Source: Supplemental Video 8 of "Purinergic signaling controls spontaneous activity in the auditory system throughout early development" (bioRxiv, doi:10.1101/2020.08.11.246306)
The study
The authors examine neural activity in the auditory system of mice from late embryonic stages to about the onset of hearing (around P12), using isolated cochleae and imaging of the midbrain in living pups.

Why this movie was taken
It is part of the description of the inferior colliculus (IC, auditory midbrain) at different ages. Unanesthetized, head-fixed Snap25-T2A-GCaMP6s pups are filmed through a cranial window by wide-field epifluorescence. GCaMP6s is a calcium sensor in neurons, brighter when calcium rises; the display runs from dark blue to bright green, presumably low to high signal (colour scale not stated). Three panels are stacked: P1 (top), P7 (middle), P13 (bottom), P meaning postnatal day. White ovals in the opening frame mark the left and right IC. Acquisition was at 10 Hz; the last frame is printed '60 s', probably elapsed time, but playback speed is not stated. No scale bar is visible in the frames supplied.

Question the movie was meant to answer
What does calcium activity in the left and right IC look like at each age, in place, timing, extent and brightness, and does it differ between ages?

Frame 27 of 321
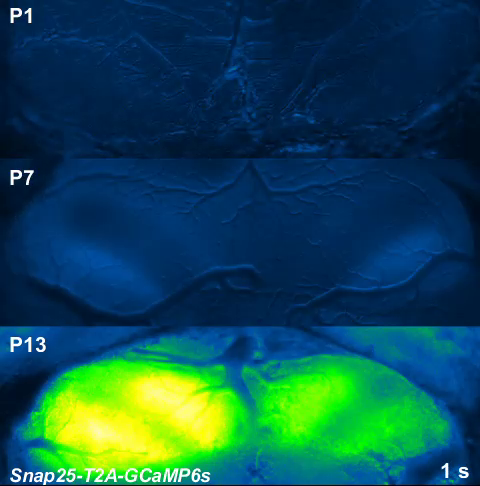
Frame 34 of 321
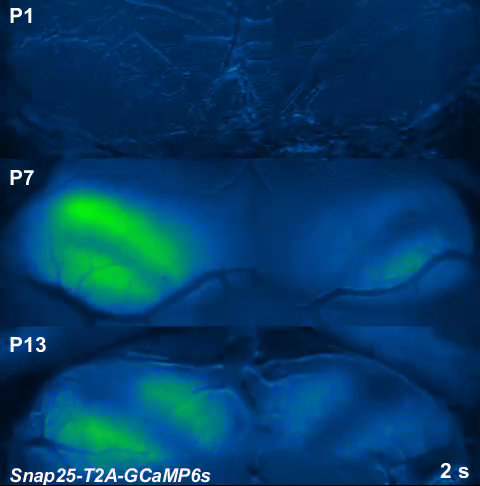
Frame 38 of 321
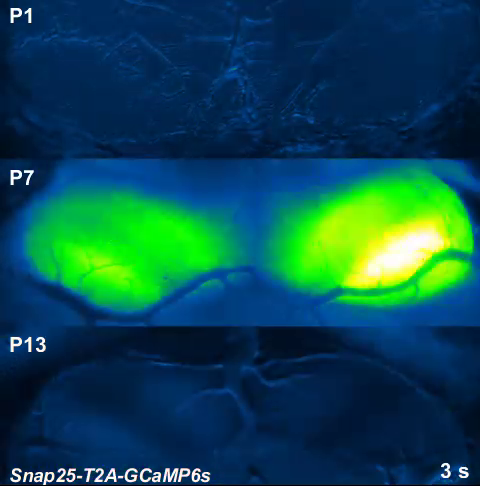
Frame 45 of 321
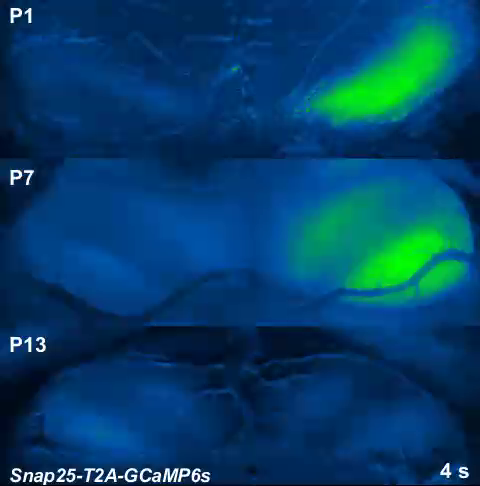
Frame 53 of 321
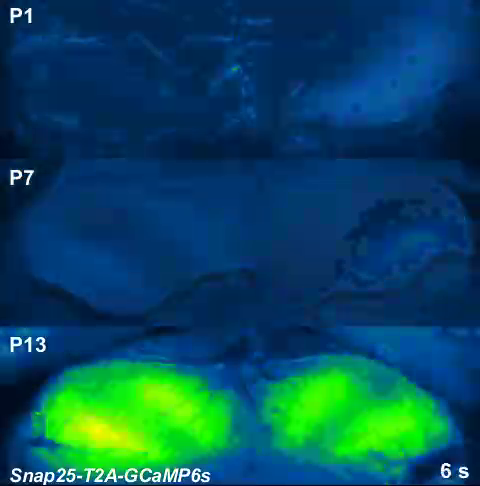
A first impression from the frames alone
P13 neurons switch between a paired-band pattern and a pattern that fills the gap, and partly switch back. Seen: through about 17 s most P13 events show paired medial and lateral bands (frames 27, 55, 92, 110). At 21 s the left lobe is filled, by 27-29 s activity lies along the intervening strip with the posterolateral zone low, and at 45-50 s one-sided events fill the middle of a lobe. At 54 s the left lobe again shows two patches with a weaker gap while the right is filled (frame 293). The change is therefore not simply progressive bleaching or loss of one region. Inferred: the dominant frequency region of the drive changes over tens of seconds, perhaps a change from external or self-made sound to spontaneous cochlear bursts. The one-sided events shown are of the filled type, which hints at two event classes.

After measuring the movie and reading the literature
Active pitch zones shift in young mouse midbrain
In one 13-day-old mouse filmed for one minute, bright paired stripes in the hearing midbrain give way after about 20 seconds to dimmer activity mainly in the strip between them, but single events do not sort cleanly into two kinds, and the cause is unknown.

The claim of two switching event types did not survive its main test. When the signal just before each P13 event is subtracted, early and late events do not differ (p=0.68 left, 0.40 right), and increment maps have no change point (p=0.92 and 0.32). Gap-filling increments occur early, and paired stripes occur late, for example at frames 175 and 293.

What is seen, in one pup over one minute, is a change in the overall picture. At event peaks through frame 114 both lobes show a medial and a lateral stripe with a dimmer gap (8/8 left, 9/9 right); from frame 129 this holds for 5/15 and 3/14. Raw maps change at frame 129 in both lobes, and no circular shift of the trace reproduces the drop. Brightness falls at the same time: only one of 17 early peaks lies in the late range. Brightness-matched frames still differ, though most early ones are event tails. Drift is at most 0.6 pixel, and the signs survive other colour mappings. The gap does not brighten. Stripes dim most, the gap less, the anterolateral end least, leaving a curved strip with a dark posterolateral zone. Frame 293 is better read as paired stripes added to a standing glow than as one lobe switching back. One-sidedness does not separate the epochs.

The geometry is known. Adult mouse dorsal colliculus has a central low-frequency strip in this orientation, with frequency rising to both sides (PMC6834370), and prehearing events are already described as single or dual bands by future frequency (PMC8079389). I infer that strong mid/high-frequency drive waned while low-frequency activity partly persisted. No tones were played to this pup, so this is not shown. Whether sound, self-made sound, chance order of cochlear bursts, or arousal caused it is untested. Tissue outside the colliculus brightens late, and the Methods warn that cortical or superior collicular events can light the colliculus.

No second P13 movie exists. Four P7 panels (8 lobes) show no change point, but a planted change was found only 15-33% of the time, so they cannot show absence. The source reports isofrequency domains and plots clusters of large P13 events in Figure 9C, without positions; Figures 10 and 11 add none. This is a modest instance of known tonotopic variation. Mapping events across the nine P13 recordings, with sound and movement recorded, would decide.

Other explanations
Causes of the temporal change (all untested):
1. External or self-made sound in the first ~17 s, cochlear bursts or quiet afterwards, ~35%. For: large, bilateral train (L-R r=0.94, then 0.87); P13 is about hearing onset; Fig 9C P13 plots dense high-amplitude clusters. Against: no sound record; nothing ties those clusters to bands.
2. Chance run of ordinary bursts at different tonotopic places, ~30%. For: variety at P7, increments mixed in both epochs, one recording. Against: both raw lobes change at f129; but lobes share input, and the P7 null has low power.
3. Arousal, movement or other non-auditory input, ~25%. For: extra-IC corner signal 9 to 34, cerebellar flash near f189-192, movement-sensitive IC cells known. Against: hot spot-corner correlation only 0.30 late; known movement cells are caudolateral, dark here.

Measurement rivals:
4. Light spread from cortex/superior colliculus as sole cause, ~10%. Methods say such events broadly light the IC and were excluded from analysis. Against: uniform or linear haze cannot reverse BI sign; posterolateral zone stays dark. It may contribute to the late glow.
5. Amplitude or display alone, ~8%. For: early peaks are nearly all brighter than late ones. Against: matched frames differ, and larger events have LOWER BI within epochs (rho -0.45/-0.38 early). Focus, drift, bleaching <5% (geometry).

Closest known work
Nearest: PMC8079389 (opened): same preparation, P0-P13, single (future low-frequency) and dual bands, activity falling at P13 with 'the beginning of external inputs'. Same band geometry; passages read do not describe a change in band position over tens of seconds. 
PMC6834370 (opened): adult central low-frequency strip with mirror gradients; tones, two-photon; no change of regime. 
PMC10298803 (opened): P13-P15 tone-evoked isofrequency domains and P7 spontaneous bands; no event sequence in passages read. 
Abstracts only: PMC12964220, PMC7004561 (adult locomotion-related IC activity); PMC8373948 (bone-conducted responses in rat from P8). Babola 2018 not found by search, not opened. 
Left as new: one minute at P13 in which band dominance of raw maps drops at ~20 s.

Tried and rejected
Two discrete event classes: not supported. Link to sidedness: not supported beyond f247 and f276. Drift/focus and a monotonic colour-scale error as sole causes: rejected. Uniform or linear haze as sole cause: rejected on geometry (inference). My first claim of absence at P7: withdrawn, test power 15-33%. My first claim that the hot spot was roughly kept: narrowed, it depends on leaving out quiet late frames. First-event increment (f27-f21) is contaminated by the printed ovals.

